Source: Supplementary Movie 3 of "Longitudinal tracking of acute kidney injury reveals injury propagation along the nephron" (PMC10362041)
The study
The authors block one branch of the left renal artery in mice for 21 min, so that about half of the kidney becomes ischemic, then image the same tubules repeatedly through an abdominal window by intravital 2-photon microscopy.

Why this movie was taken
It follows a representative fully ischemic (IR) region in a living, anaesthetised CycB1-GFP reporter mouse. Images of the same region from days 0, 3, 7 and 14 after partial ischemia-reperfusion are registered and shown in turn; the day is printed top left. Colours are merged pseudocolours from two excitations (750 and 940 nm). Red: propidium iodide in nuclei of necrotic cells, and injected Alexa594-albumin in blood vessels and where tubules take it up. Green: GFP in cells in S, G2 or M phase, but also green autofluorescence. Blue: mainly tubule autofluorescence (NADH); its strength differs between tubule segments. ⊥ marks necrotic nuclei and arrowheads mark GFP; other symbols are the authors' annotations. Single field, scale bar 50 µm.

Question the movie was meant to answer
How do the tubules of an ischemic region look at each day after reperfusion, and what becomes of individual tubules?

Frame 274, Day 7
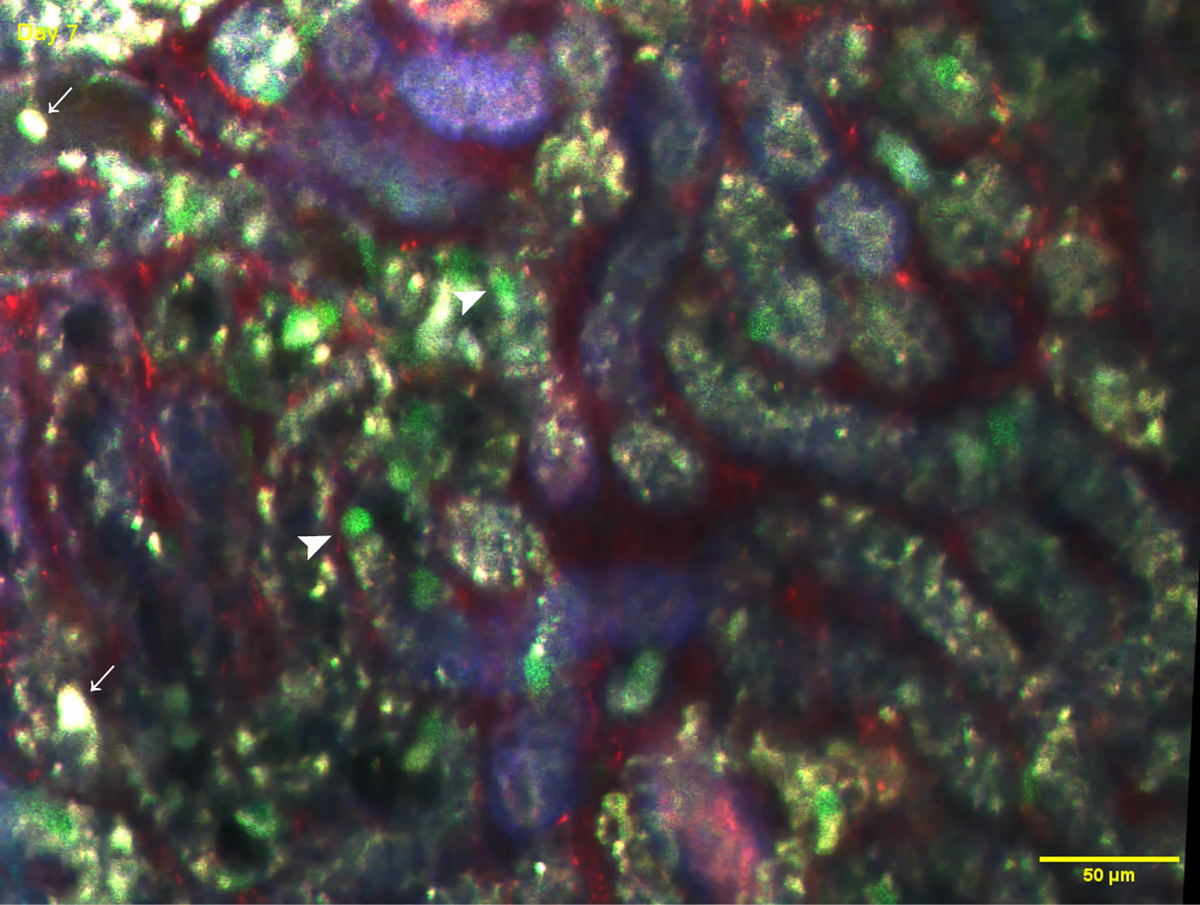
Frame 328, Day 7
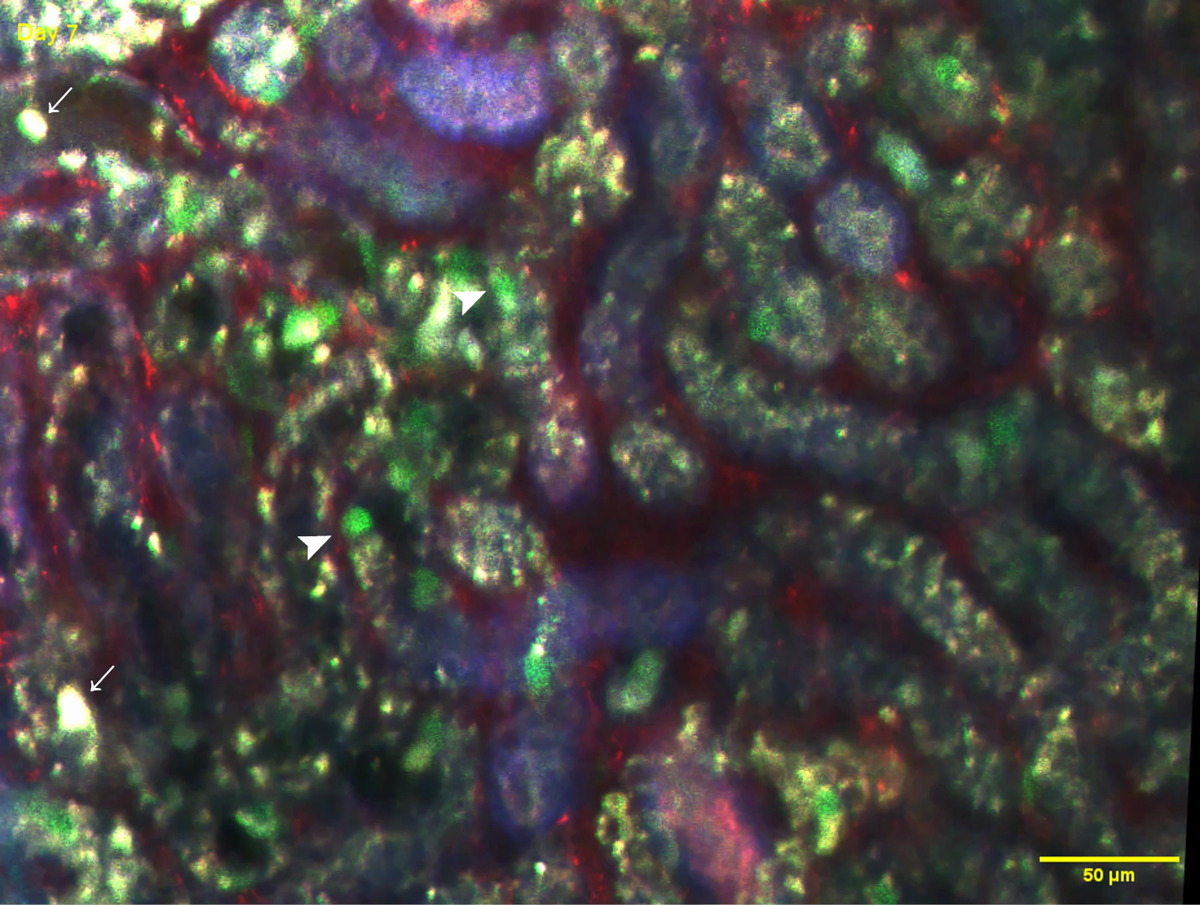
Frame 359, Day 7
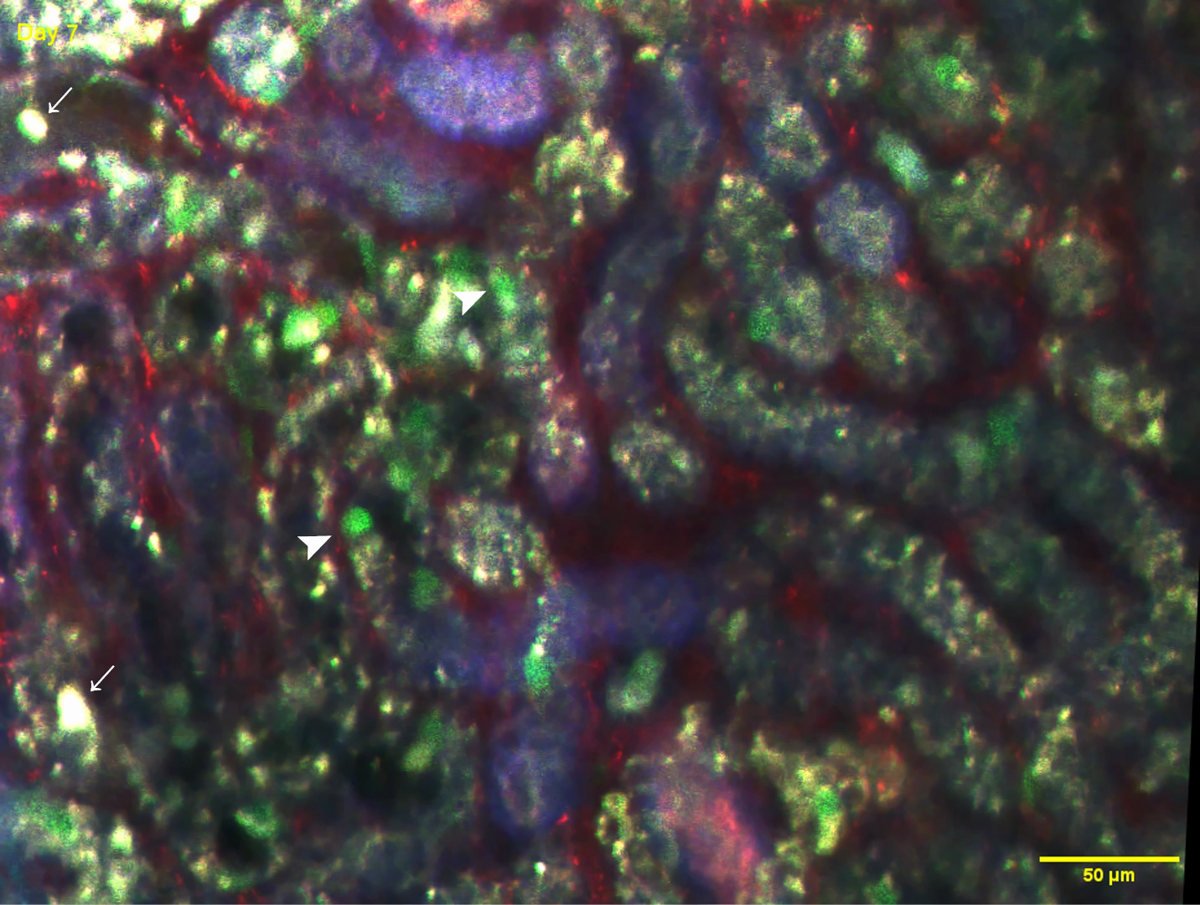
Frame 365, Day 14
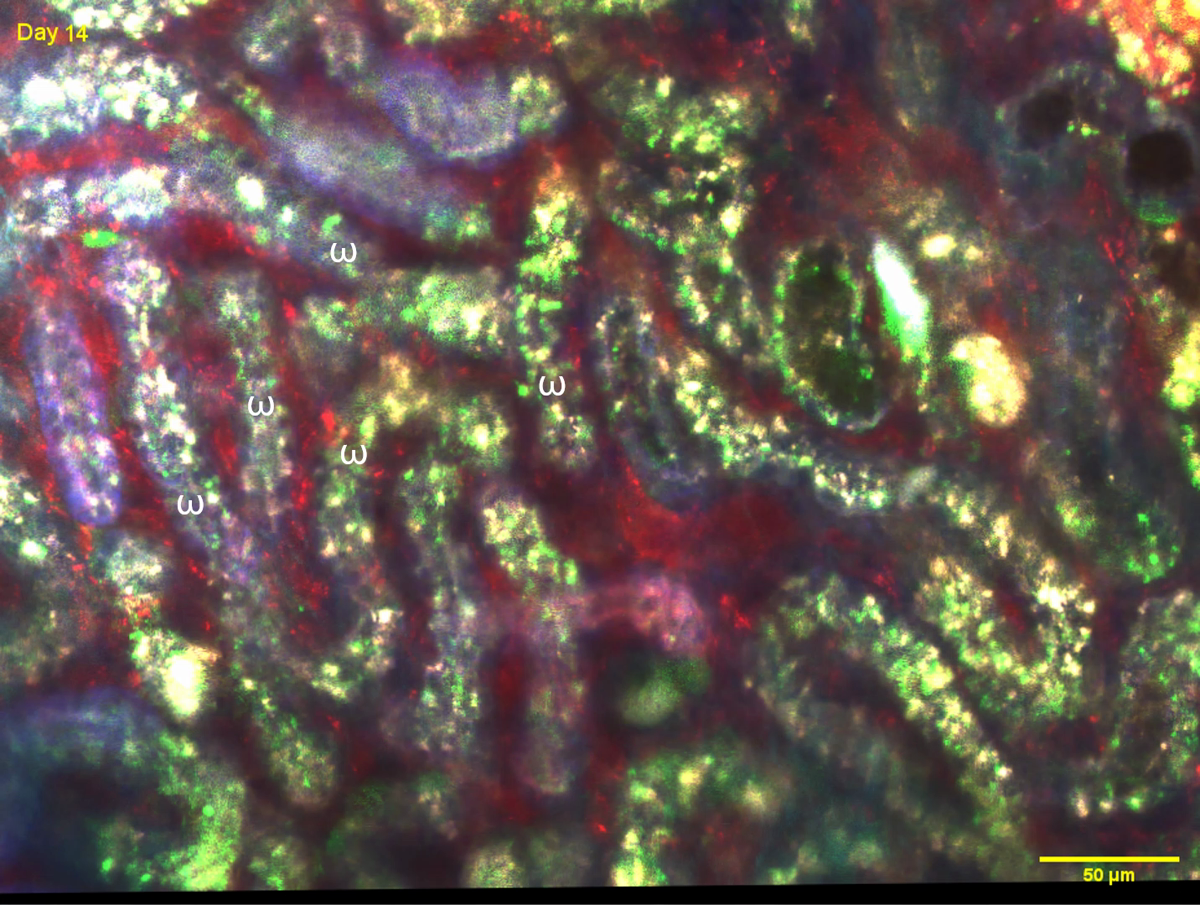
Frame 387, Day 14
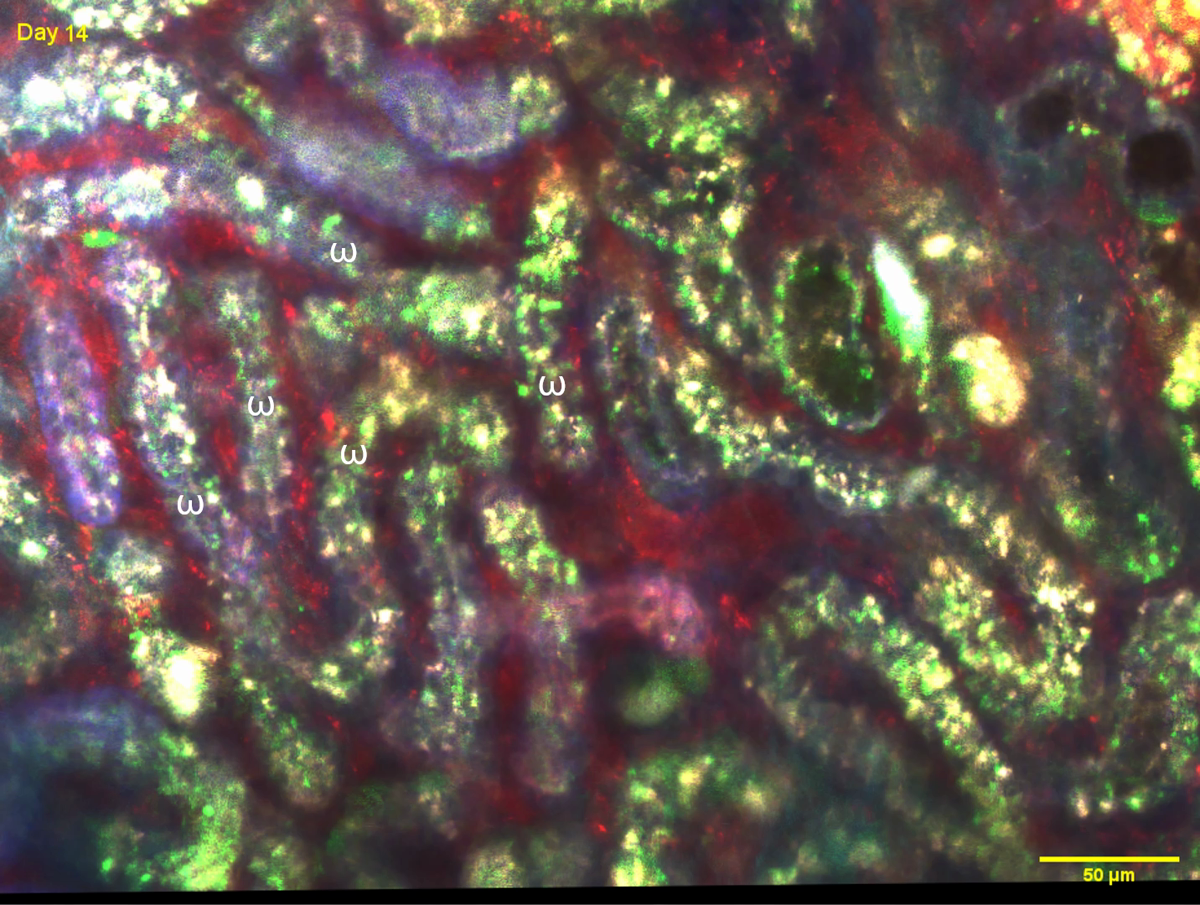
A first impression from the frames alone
Large compact plugs appear between day 7 and day 14, apparently along the course of a spared slender (distal/collecting) segment. Seen: on day 14 two very strong bodies, a tapered spindle and a compact ovoid about as wide as the day 0 slender segment (roughly 25 µm), lie beside the thin-walled, wide-lumen tubule. On day 7 that spot held only a dim NADH-toned profile ringed by albumin, so the material arrived, condensed or came into focus after day 7, when casts elsewhere were declining. A fleck in the upper bulb of the slender segment on day 0, and a pale ovoid near there on days 3 and 7, could be precursors; this match is uncertain because the position differs on day 14. Established: shed cells and protein can lodge in distal segments. Inference: late plugging of a segment that escaped necrosis could block surviving upstream nephron and produce the wide lumen nearby, a secondary mechanism separate from the first necrosis.

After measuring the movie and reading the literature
A debris plug persists in one kidney tubule
In one field of an injured mouse kidney, a small pale plug stays at one site, probably inside a spared distal tubule, from day 3 to day 7; two much brighter bodies are seen nearby on day 14, but whether either grew from it or blocks flow cannot be told.

After ischemia, dying proximal cells shed debris that forms casts and drifts down the nephron. The first reader saw two bright bodies on day 14 near a slender segment that had escaped necrosis and proposed late plugging with obstruction upstream.

The deciding tests could not be run: depth, flow and segment identity on day 14 need z-stacks, tracer and staining. The substitute, registration to day 14, failed.

What is seen: 2 of 2 bodies are present on day 14, a 47 x 16 µm spindle and a 36 x 21 µm ovoid, heavily clipped. The movie is four stills of one field, so their arrival is bracketed only to a week, in one plane.

The site was not simply empty before. One pale body sits in what looks like the upper bulb of the slender segment on day 3 and again on day 7. Registration between those days is strong (0.56-0.70) and brings the two positions within 3-7 µm. This is 1 of 1 body tracked over 1 interval. That its tubule is the day 0 slender segment is judged by eye; day 0 to day 3 registration failed.

The two day 14 bodies differ in colour. The spindle is low in red and rich in blue, the ovoid yellow and among the least blue objects that day, more like proximal debris. I cannot say that the day 7 body became the spindle. Several measurements speak against leaning on it: a 49 µm apparent shift, an unremarkable colour on day 3 (37th of 106), another body with the same red/green ratio, and an axis that the ovoid shares. Display scaling alone is unlikely, because a second pale body stayed nearly constant from day 7 to 14, but a change of plane is quite possible.

Obstruction is untested. A nearby necrotic tubule already had an open lumen on day 0; I could not show a wider one later, nor prove it is the same tubule.

Movie 1 has an albumin-rich filling in a blue hairpin from day 0 to 7, a different material; movie 2, the only one able to test a day 7-14 change, shows no such plug by eye. So the late event repeats in 0 of 1.

The source paper describes downstream cast travel and measures it in proximal segments to day 3; Fig. 3a shows filled slender profiles. The same group later reported that on day 10 casts remain only in distal tubules and collecting ducts. Retention of a distal cast is therefore known. Only its possible late enlargement would be new, and that is unproven.

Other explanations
Rivals overlap, so the figures need not add to 100 %.
1. Change of optical plane. For: tissue contracted, new profiles enter, day 14 registration fails; the paper works from volumes aligned by hand-placed landmarks. Against: nothing decisive. About 50 % as at least part of the appearance.
2. Ordinary proximal granular cast. For: ovoid colour. Against for the spindle: low red, high blue. About 25 % for the spindle, 60 % for the ovoid.
3. Interstitial or crystalline body, second-harmonic signal, or a bright cell. For: near white, tapered, no visible wall; green centroid lies about 13 px below red and blue. Against: second-harmonic light would not be expected to clip red and green (inference). About 20 %.
4. Display scaling alone. For: field median rose from about 58 to 81, clipping. Against: second pale body control, one object only. About 5 %.
5. Late plugging obstructs a surviving nephron (first reader). For: proximity only. Against: open lumen on day 0 nearby, no tracer, no connection. Under 10 %.

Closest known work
Nearest: PMC12542942 (Sci Adv 2025, opened), same partial-IRI model and imaging. Casts peak in the first 4 days, are in 3 % of segments on day 7, and on day 10 are found only in distal convoluted tubules and collecting ducts. Same: late casts confined to distal segments. It also reports dilated, flat-walled tubules that later atrophy. Left as new: only a possible enlargement of one retained distal cast between days 7 and 14, which is unproven here.
PMC10362041 (source, opened): downstream cast travel, proximal measurements to day 3.
PMC12996993 (opened): albumin-keratin and heme casts obstruct tubules and vessels, rat 0-24 h and human kidneys; distal heme casts are called well established. Differs: early, fixed tissue.
PMC7023741 (opened): histological cast score, no tracking. PMC10164931 (opened): method paper, no distal cast result in the passages found. PMC8050301 (abstract only): actin changes at onset of IRI.

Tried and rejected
Registration to day 14: one setting agreed with a manual match of the ring; varied windows and channels did not, so it was dropped. Registration day 0 to 3: inconsistent. Colour as identity: not distinctive on day 3. First colour ratios with clipped pixels replaced by unsaturated ones. Axis as identity: the ovoid shares it. Lumen size: percentile thresholds are limited by the box; local thresholds gave about 315-660 µm² on day 0 and none, 250 or 560 µm² on day 14 depending on threshold, unusable for widening or its absence. Movie 2 bright-object count: walls and gain dominate. Literature search for late crystals after IRI: no direct match.

